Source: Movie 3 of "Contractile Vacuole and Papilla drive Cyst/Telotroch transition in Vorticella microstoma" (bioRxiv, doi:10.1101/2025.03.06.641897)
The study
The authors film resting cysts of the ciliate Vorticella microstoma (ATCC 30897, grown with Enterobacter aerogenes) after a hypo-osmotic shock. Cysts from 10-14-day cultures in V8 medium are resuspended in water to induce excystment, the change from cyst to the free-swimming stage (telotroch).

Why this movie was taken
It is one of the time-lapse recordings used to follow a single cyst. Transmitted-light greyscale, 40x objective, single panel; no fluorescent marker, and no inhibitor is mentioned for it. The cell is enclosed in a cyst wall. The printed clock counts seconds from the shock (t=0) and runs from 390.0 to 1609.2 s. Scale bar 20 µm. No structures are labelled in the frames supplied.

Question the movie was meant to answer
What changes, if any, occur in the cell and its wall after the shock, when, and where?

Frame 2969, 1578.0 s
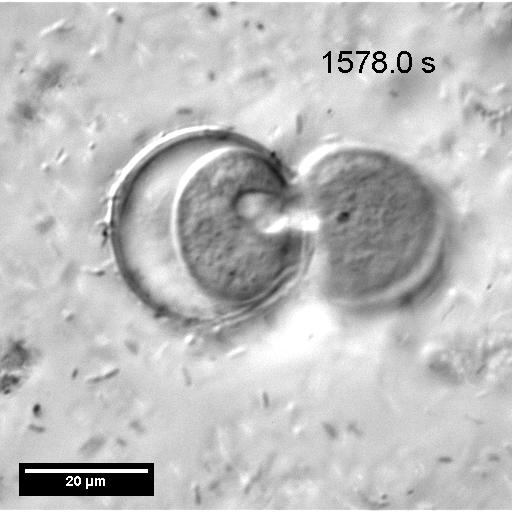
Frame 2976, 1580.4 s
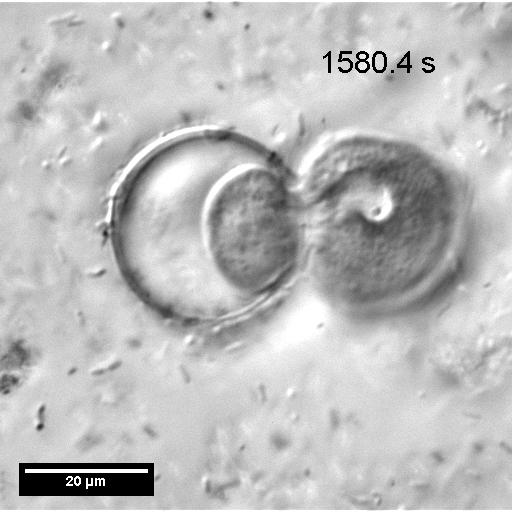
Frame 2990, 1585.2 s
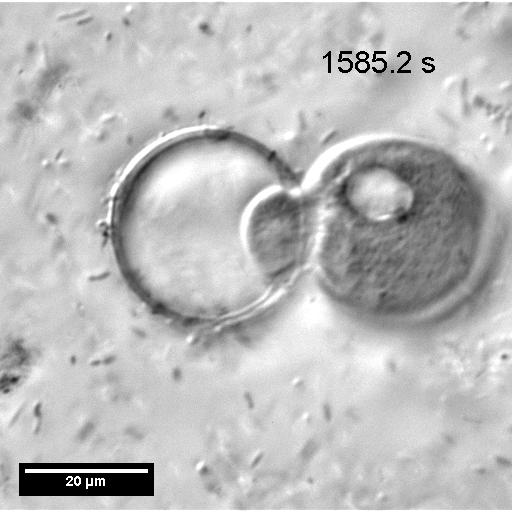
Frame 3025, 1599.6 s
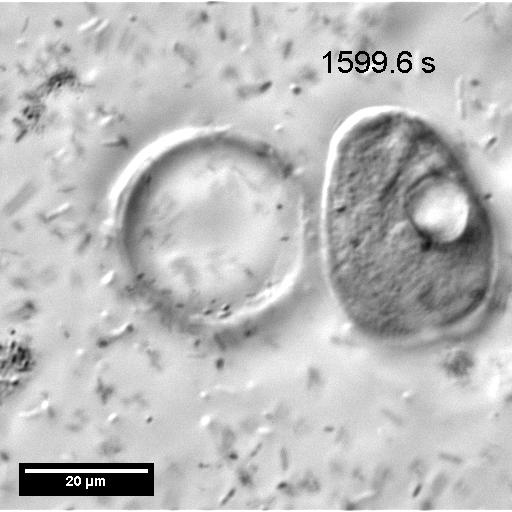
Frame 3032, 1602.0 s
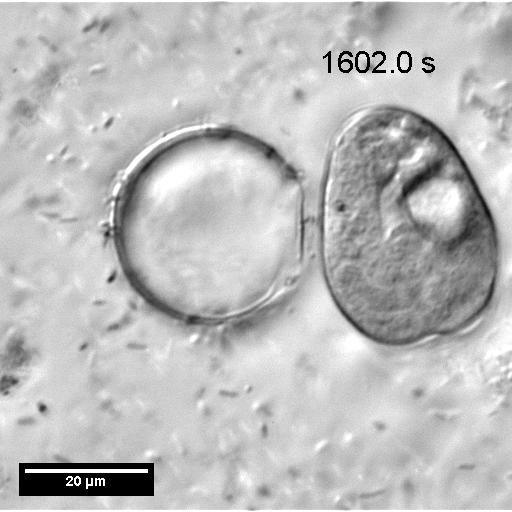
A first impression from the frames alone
The casing refills about a hundred times faster than the vacuole ever pumps. Frames: at 1573 s the cell still nearly fills the casing; by 1578 s a large clear crescent lies behind it, and the casing stays round with no buckling. Taking an inner diameter of about 29 µm and the size of the inner lobe, my rough estimate is 5,000-6,000 fL of new space in about 5 s, over 1,000 fL per second, against a peak vacuole export near 10 fL per second. Inference: water must cross the wall or enter around the neck almost freely, or a material lying between cell and wall must swell very quickly. A freely leaking wall could not hold a large hydrostatic pressure behind the cell unless trapped solute or gel kept drawing water in. This makes the route and content of the clear space central to what drives exit.

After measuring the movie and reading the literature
Cell slips out; rigid casing fills with fluid
In three of three filmed cysts, the round shell left behind by the escaping cell fills with clear fluid within seconds to tens of seconds; where the fluid comes in was not tested, but a leaky shell or a small gap at the hole would be enough.

What moves the fluid cannot be tested in these films: there is no dye, and exit is sampled every 2.4 s or more slowly. What can be tested is how much space opens, when, and whether the casing gives way.

In three of three cysts the cell squeezes through a tear and a large clear space appears behind it. In the main movie nothing comparable is present at 1573.2 s; 2.4 s later a crescent is open. Assuming axial symmetry, it holds about 2,400 fL at 1575.6 s, 6,100 at 1578.0 and 12,300 at 1585.2 s, peaking near 1,500 fL/s. Movies 1 and 2 gain about 3,700 fL in six frames and 6,200 fL in 4 s. The outer lobe's volume matches the clear space within wide error, so the cell need not shrink. The outer rim shows no shrinkage in the two casings measured, where an imposed 2% is recovered.

Three results went against stronger wording. First, the vacuole's average output is 150-200 times lower, but systole empties it in 0.8-1.2 s, so refilling is only 4-8 times its peak. Second, in Movie 1 the cell draws back 0.5-1.1 um from the wall over minutes before release, which partly meets the reader's own refutation condition; Movies 2 and 3 cannot resolve so thin a gap. Third, Movie 1 slows about tenfold during exit.

How demanding is the inflow? Spread over the wall it is about 0.6 um/s. A 1 um porous wall with 4-12 nm pores would pass it at 0.1-1 kPa; a half-micrometre slit at the neck at about 7 Pa. These are assumed geometries, but they show that the rate neither identifies the route nor needs an unusual mechanism. A wall can bear tension without holding water, whereas vacuole filling is membrane-limited.

I therefore favour self-extrusion with passive refilling (about 75%). A swelling gel or trapped solute that helps push stays possible (about 15%), raised by the early gap in one movie; against it, that gap grew at a very roughly estimated 5 fL/s, and no gel front or clear wall expansion was seen.

The source describes stretching, rupture and release, and its Fig. 5 kymogram shows the cell edge leaving the papilla side, but I found no volume, rate or comment on the fluid in the passages and figures opened. Colpoda work already takes water to pass the cyst wall. What is new is a rate for three cysts. Finley and Lewis (1960) could not be checked.

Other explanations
1. Wall pores versus neck: undecided within the best reading, about 50:50 or both (inference); 2.4 s sampling cannot show inflow at the neck.
2. Swelling gel or trapped solute draws water in and pushes: ~15% (raised from 8% after). For: slow gap before release in Movie 1 (1 of 3); its very rough rate is similar to average vacuole output; static texture and an arc remain in emptied casings (ambiguous). Against: the first fast interval in 3 of 3 is >=1,000 fL/s, versus ~5 fL/s beforehand in Movie 1; no gel front; Movie 1 slows as the gap grows; no clear wall expansion (a +1-2% reading in Movie 3 is focus-confounded and cannot be used either way).
3. Elastic wall recoil as main source: ~4%; no shrinkage in 2 of 2 casings measured, with 2% detectable in control.
4. Vacuole fluid or cell shrinkage fills the fast gap: ~3%; one vacuole load (~215-270 fL) is far too small, and outer-lobe volume matches the clear space. Vacuole fluid could account for the slow early gap of Movie 1.
5. Artefact of focus, duplicated frames or projection: ~3%; three movies with different contrast agree.

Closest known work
Nearest, opened by passages: PMC13731103 (published source): same event; refill not measured in passages read. PMC4070682 (opened by passages), Colpoda cucullus: vacuole expansion ruptures the outer wall and the cell emerges within seconds to minutes; states that passive inflow may be balanced by turgor of the rigid wall, so water is taken to pass the wall; no refill volume or rate. PMC8891572 (opened by passages), review: wall as a whole may be left behind. PMC2924369 (opened by passages), Giardia: intact wall impermeable to small molecules, so leakiness cannot be assumed for all cysts. PMC12818911 (search result only). Finley & Lewis 1960 on Vorticella excystment not accessible. Left as new: only the volumes and rates for three V. microstoma cysts, and the slow gap before release in one.

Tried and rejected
My first-draft statement that no gap builds up before release: rejected for Movie 1 by checks. Wall circle fits on the darkest rim point (apparent growth 29.6 to 30.9 um): rejected because the dark point switches from cell edge to wall; replaced by outer-rim registration with a scaling control. Brightness of casing (209) against bath (201) as a gel test: not interpretable in this contrast. High-pass search for a gel front: static texture, ambiguous with compression. Pre-release gap in Movies 3 and 2: not measurable across focus steps. Bacterial tracking at the neck: impossible at 2.4 s. Searches on wall permeability and matrix swelling: no direct match.

